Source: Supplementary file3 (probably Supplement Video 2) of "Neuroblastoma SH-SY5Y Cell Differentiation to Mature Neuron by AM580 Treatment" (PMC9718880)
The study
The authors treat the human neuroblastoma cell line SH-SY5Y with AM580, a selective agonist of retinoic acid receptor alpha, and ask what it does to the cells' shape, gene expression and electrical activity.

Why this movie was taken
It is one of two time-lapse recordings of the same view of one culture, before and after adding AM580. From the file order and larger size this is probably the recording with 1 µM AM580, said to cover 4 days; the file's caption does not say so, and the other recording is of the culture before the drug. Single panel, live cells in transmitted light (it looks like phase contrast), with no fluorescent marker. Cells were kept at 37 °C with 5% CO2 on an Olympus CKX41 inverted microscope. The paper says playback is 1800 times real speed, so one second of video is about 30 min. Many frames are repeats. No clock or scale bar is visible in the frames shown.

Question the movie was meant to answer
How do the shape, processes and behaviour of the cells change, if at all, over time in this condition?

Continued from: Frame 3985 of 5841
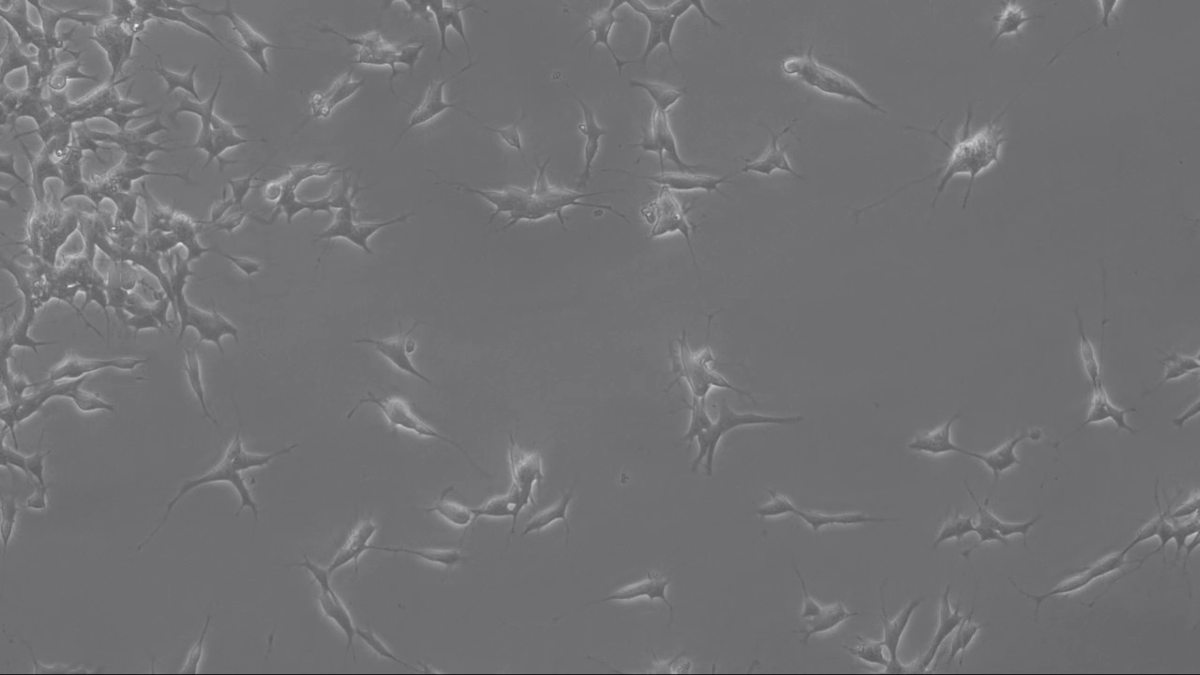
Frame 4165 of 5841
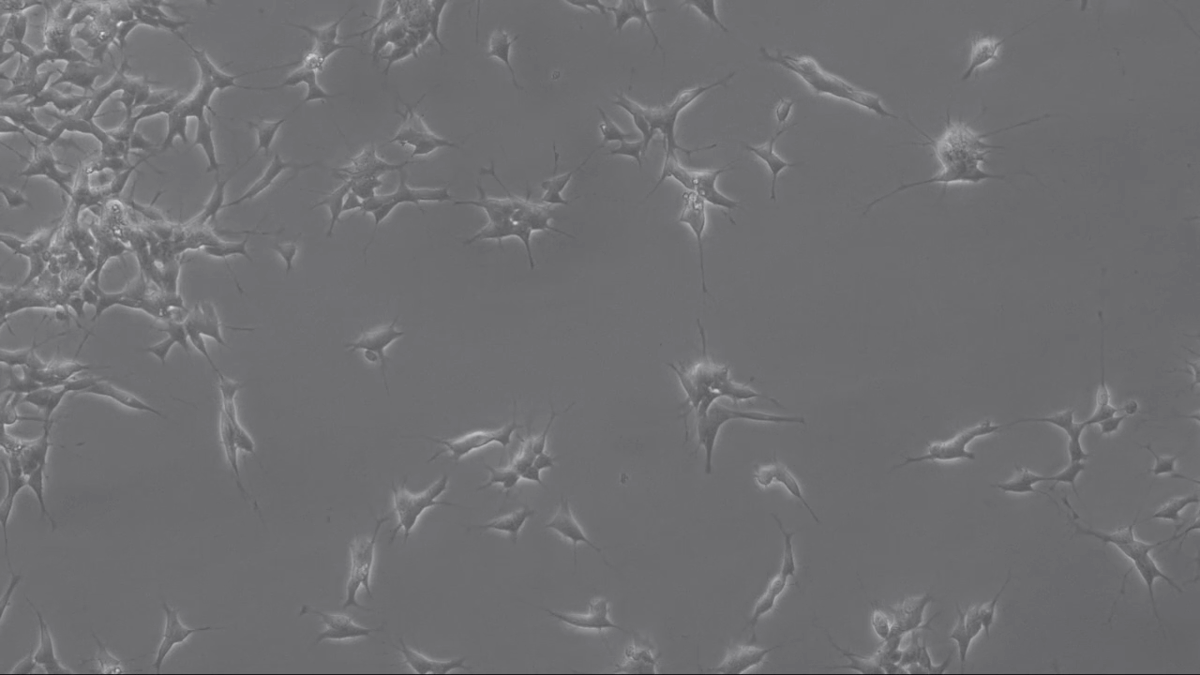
From about 65 to 68 hours, if the recording spans four days, the neuroblasts continue to regroup, but the sideways process below the centre passes a further persistence test. It keeps its direction and roughly its length throughout while the cells above it compact and respread. Outlasting that remodelling for about seven hours in all strengthens the case for microtubule support and firm adhesion, though a single process does not establish a RARα effect. Above that cluster, the upper-central group extends a fine process downward, and the two groups now point toward each other without clear contact.

Elsewhere, adhesions are less durable. The lower-left chain breaks into separate cells, and the cluster beside it splits into spindles. In the outlying group next to the colony, a cell stays round for about half an hour and then cleaves in two. At the colony's lower margin, elongated cells join into a strand that soon thins to fine processes. The colony core first packs tightly, then opens gaps again, consistent with changing actomyosin tension. Selective process persistence therefore coexists with ordinary motility and continued division.

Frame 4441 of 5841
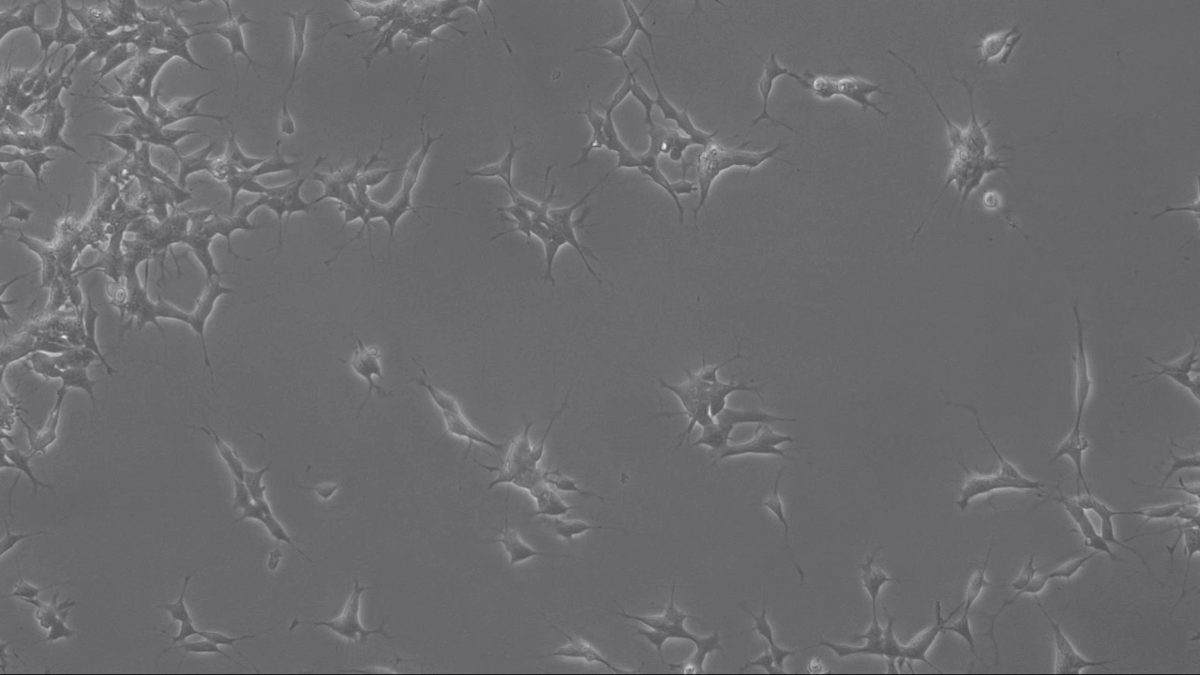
From about 68 to 73 hours, if the recording spans four days, the neuroblasts again turn exploratory processes into routes for migration. At lower right, a cell that had long held a fine upward process moves its body along it within the last two hours or so, becoming a slender spindle still linked to the cells behind. That suggests a leading process rather than an axon.

The colony extends a multicellular arm to the neighbouring outlying cluster, and the contact lasts at least an hour and a half, probably through cell-cell adhesion. The upper-central group briefly meets its neighbour, separates, then opens into a ring of cells.

The sideways process below the centre no longer gives a clean persistence test: another spindle joins alongside and the cluster rearranges around it. Division is frequent: left of the centre a spindle rounds up near 70 hours and yields two cells that part along a thin bridge, and in the upper-central neighbour a round cell splits in two near 72 hours. A cell beside the star-shaped group has just rounded up behind its retracting processes, as at mitotic entry. These cells have not left the cell cycle.

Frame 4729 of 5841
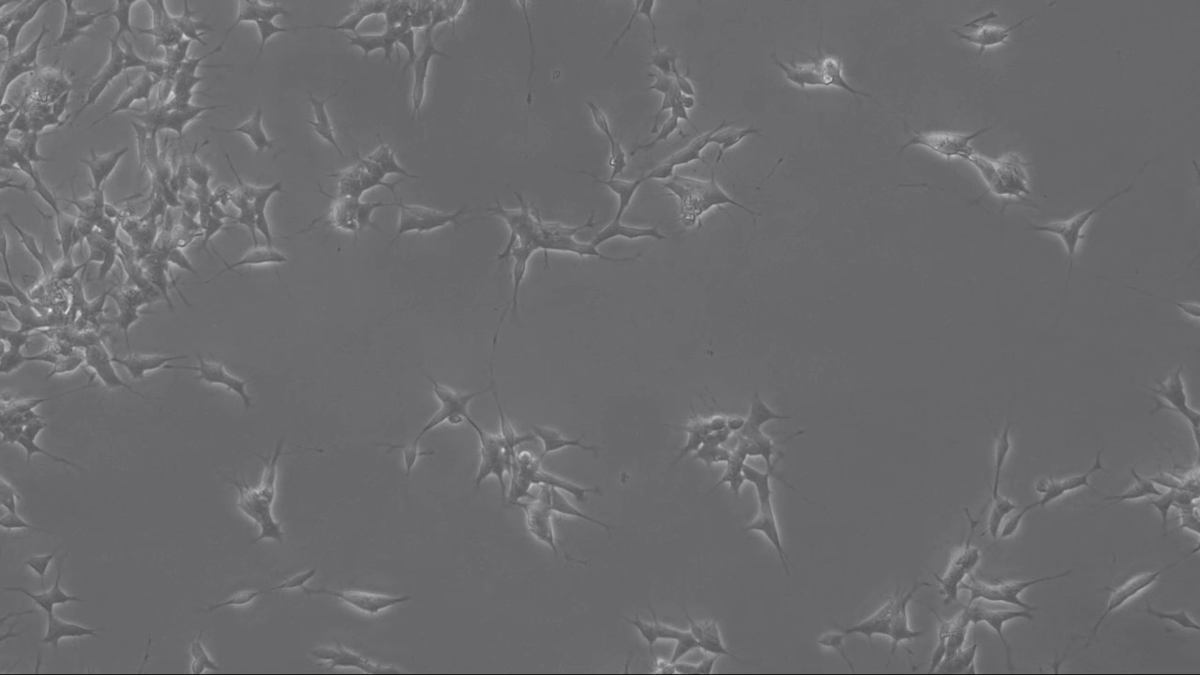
From about 73 to 78 hours, if the recording spans four days, the neuroblasts divide, shed cells and re-polarise, and the sideways process below the centre ends its long run. Within about an hour and a half, the cells there turn and send a spindle-shaped arm downward instead. That arm then holds its direction for several hours, so any microtubule support for the earlier process was reversible.

The rounded cell beside the star-shaped group divides: about 40 minutes after rounding it is two-lobed, and within another half hour two spindle daughters lie end to end along its old process. The lower-right spindle meanwhile breaks from its chain and travels up its former process path; it probably meets one daughter at its tip, and together they shorten into the three-armed form now beside the group.

The colony's arm thins to a curved chain and parts after about three hours, while two cells leave its lower margin in file. Late on, the upper-central ring has opened into a branched chain reaching its neighbour, whose fine process spans toward the cluster below. RARα-specific commitment remains unproven, and cells that still divide argue against terminal differentiation.

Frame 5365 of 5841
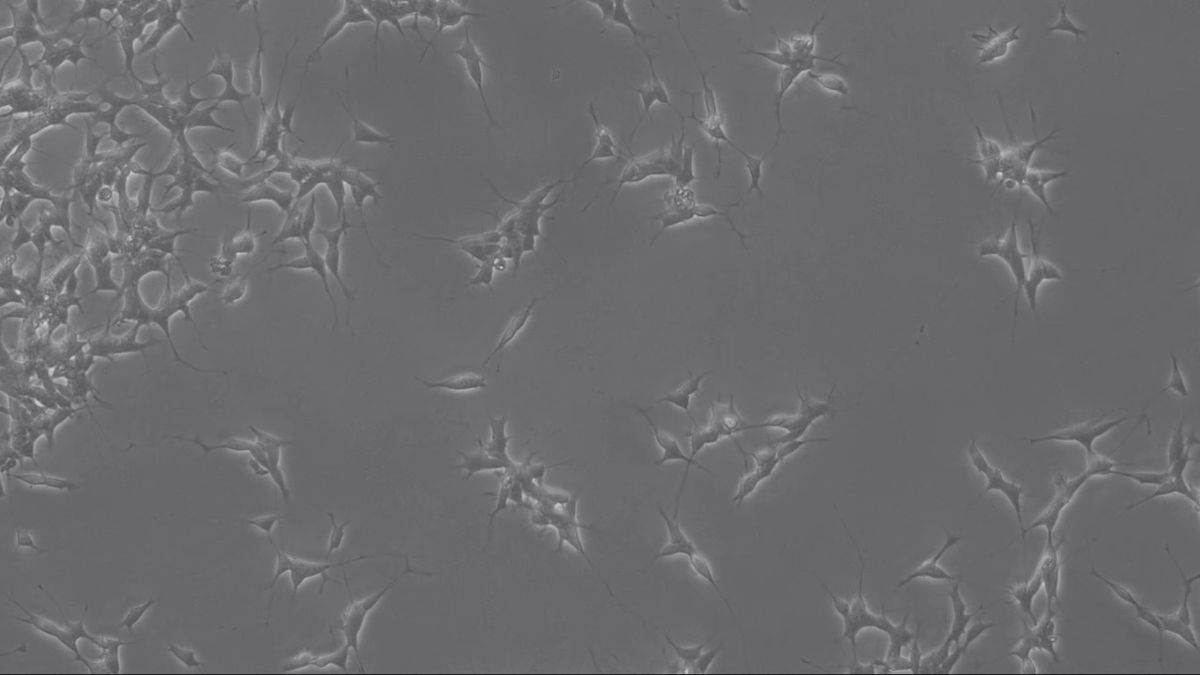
From about 78 to 88 hours, if the recording spans four days, the neuroblasts join into multicellular bridges that tension then seems to break. The colony takes in its outlying cluster and, by about 85 hours, links through a chain of cells to the upper-central neighbour; within two to four hours that chain parts and the neighbour recompacts. The colony itself opens into a lattice of curved strands around cell-free gaps, as expected when adherent cells pull on one another. A lower-margin strand briefly closes one gap, then fails, and two cells round up beside a granular clump that was already lodged there and is probably debris or a dying cell. Just below the colony, another cell stays bright and round for nearly an hour around 84 hours and then appears as two bodies, a probable division.

The downward arm below the centre lasts about three more hours before its cells separate; they stay nearby and end with a long process back toward the group, while the remaining cells spread into diverging branches. The three-armed cell's descendants or partners join the star-shaped group, then part. Fine processes are plentiful, but stable, RARα-specific differentiation is still not shown.

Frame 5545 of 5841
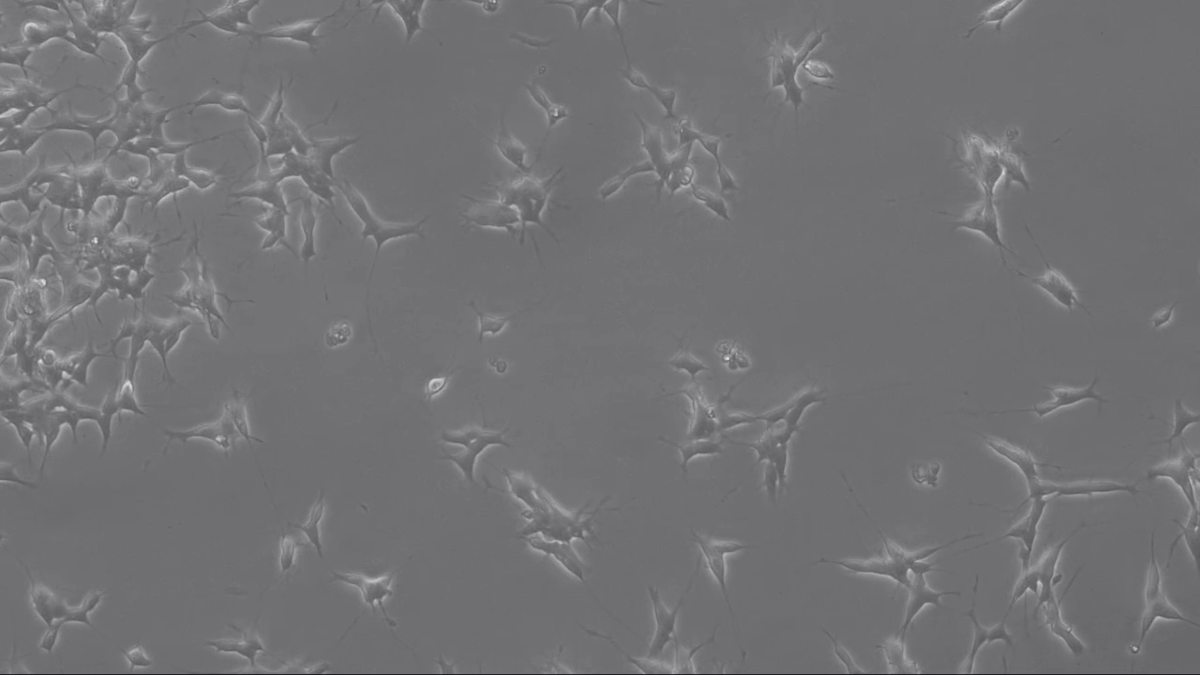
From about 88 to 91 hours, if the recording spans four days, the neuroblasts mostly part into smaller groups, and adhesions again form and fail within an hour or so. A spindle cell bridges the colony to its outlying cluster for under an hour, then the contact breaks, and that cluster sends out a cell trailing a fine process several body lengths long, either a neurite or a retraction tether.

Below the centre, the diverging branches separate and reunite into a V that then holds, but the separated cells lose their long process back to the group. The cluster beside it stretches into a chain until its end cells break away, one rounding up brightly, perhaps for mitosis or from lost adhesion.

A granular, lobed body at the colony edge disappears within the last half hour, as similar clumps without processes appear in open substrate. The whole field jumps slightly at that moment, so the culture was probably disturbed and loose, dying cells or fragments were moved; this says little about the rounded cells seen earlier. Individual processes still turn over, although fine-process length per cell area stays well above its starting and pre-drug levels.

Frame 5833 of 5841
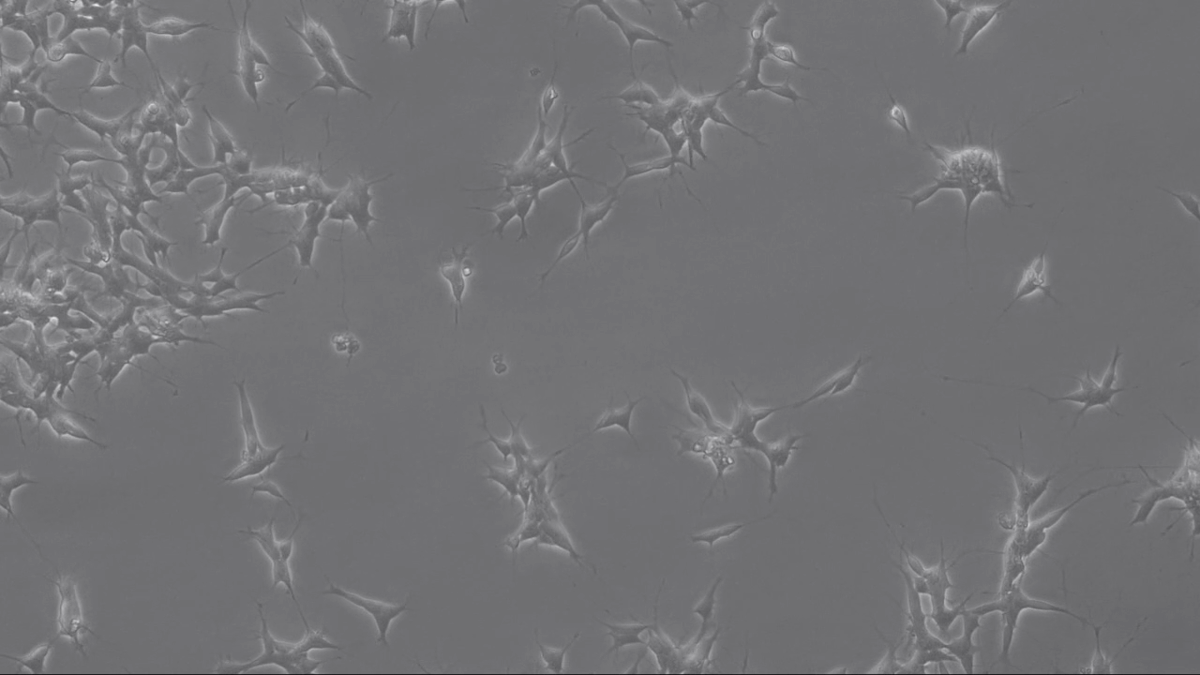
From about 91 to 96 hours, if the recording spans four days, the neuroblasts still trade partners, though a few contacts outlast the usual hour. The outlying cluster reconnects to the colony, and by about two and a half hours the link thickens into a multicellular arm that holds to the end, probably through cell-cell adhesion. Below the centre, the V contracts, then spreads again, while a spindle stays tethered to it by a thin process for over two hours. A clump of small round bodies settles on the V within the first hour and remains stuck to its cells; these may be dying cells or fragments held or engulfed by neighbours.

The star-shaped group splits, rejoins and sheds a cell, then compacts into a mound with short radial processes. A cell leaving the group above migrates toward it and now reaches it by a process. The brightly rounded single cell noted earlier respreads within an hour, arguing against death, and no division is seen.

So motility and reversible adhesion persist to the end, without a stable neurite network. Even so, fine-process length per cell area is still roughly three times that of the first hours and of the last pre-drug hours. That fits a retinoid response, but culture age and density could contribute.

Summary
SH-SY5Y neuroblasts move by pushing out actin-driven processes, gripping the substrate or a neighbour, and pulling with actomyosin. A process becomes a lasting neurite only if microtubules stabilise it. If the recording spans four days, the culture begins with mostly spindle-shaped or polygonal cells bearing short processes, beside one dense colony. Over the first 34 hours, the colony loosens at its margin and neighbouring clusters repeatedly stretch, split and regroup. Fine processes become clearly longer and more numerous between about 24 and 40 hours, then stay so. From about 34 to 59 hours, cells make longer contacts, but cell bodies often follow a process to its target, or the link thins and parts. One sideways process below the centre then holds its direction for at least seven hours before later rearrangement ends it. From about 78 hours, the colony opens into a lattice of strands and gaps, consistent with adherent cells pulling on one another. Cells divide from about 4 hours to at least 74 hours, and the cell-covered area grows about 1.6- to 1.8-fold by 88 hours, through some mix of division, spreading and arrival. At 96 hours, cells still exchange partners. AM580 would probably act slowly, through RARα-dependent transcription, which this movie does not report.

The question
The movie answers largely for shape, but not for cause. Cells remain adherent and motile throughout, repeatedly changing between spindle, polygonal and star shapes. Outside the colony, the length of fine process per unit cell area roughly doubles during the first half day, reaches about four times its starting value by 31 to 40 hours, and remains about three times that value, with swings, to the end. In the pre-drug recording the same measure shows no such rise and ends near this movie's starting level. Most individual extensions are nevertheless temporary, many serve as leading processes or tethers, and no stable neurite network is visible at the end. Longer neurites and slower growth are known responses of these cells to retinoic acid (PMC4824837). The last pre-drug frame shows the same cell groups as frame 1, so this movie continues that culture, which supports its being the AM580 recording. It cannot show that AM580 caused the change: this is one field, without an untreated culture followed for four days.

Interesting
1. Neuroblasts often move their bodies along long processes, as at lower right around 68 to 78 hours. Such processes may be leading processes rather than axons, resembling migration of immature neurons. I am fairly confident of the movement, less so of the mechanism. Nuclear and microtubule labels, with low-dose myosin or microtubule inhibitors, would test it.

2. The population keeps more fine process from about 31 hours while single processes still turn over. AM580 might raise the rate of process formation before it stabilises them. Confidence is good for the rise, low for the cause; age and density could contribute. Tracking process birth, length and lifetime in matched treated and vehicle cultures would distinguish these.

3. Brightly rounded cells have different fates. At least ten round up, cleave into two and respread, typically within one to two hours; others respread undivided, and granular clumps are probably dying cells or debris. Division several days into presumed treatment suggests the cells had not left the cell cycle. Confidence is high for the clearest divisions, such as the one beside the star-shaped group near 73 hours. A cell-cycle reporter plus a caspase dye, with and without AM580, would show whether division slows.

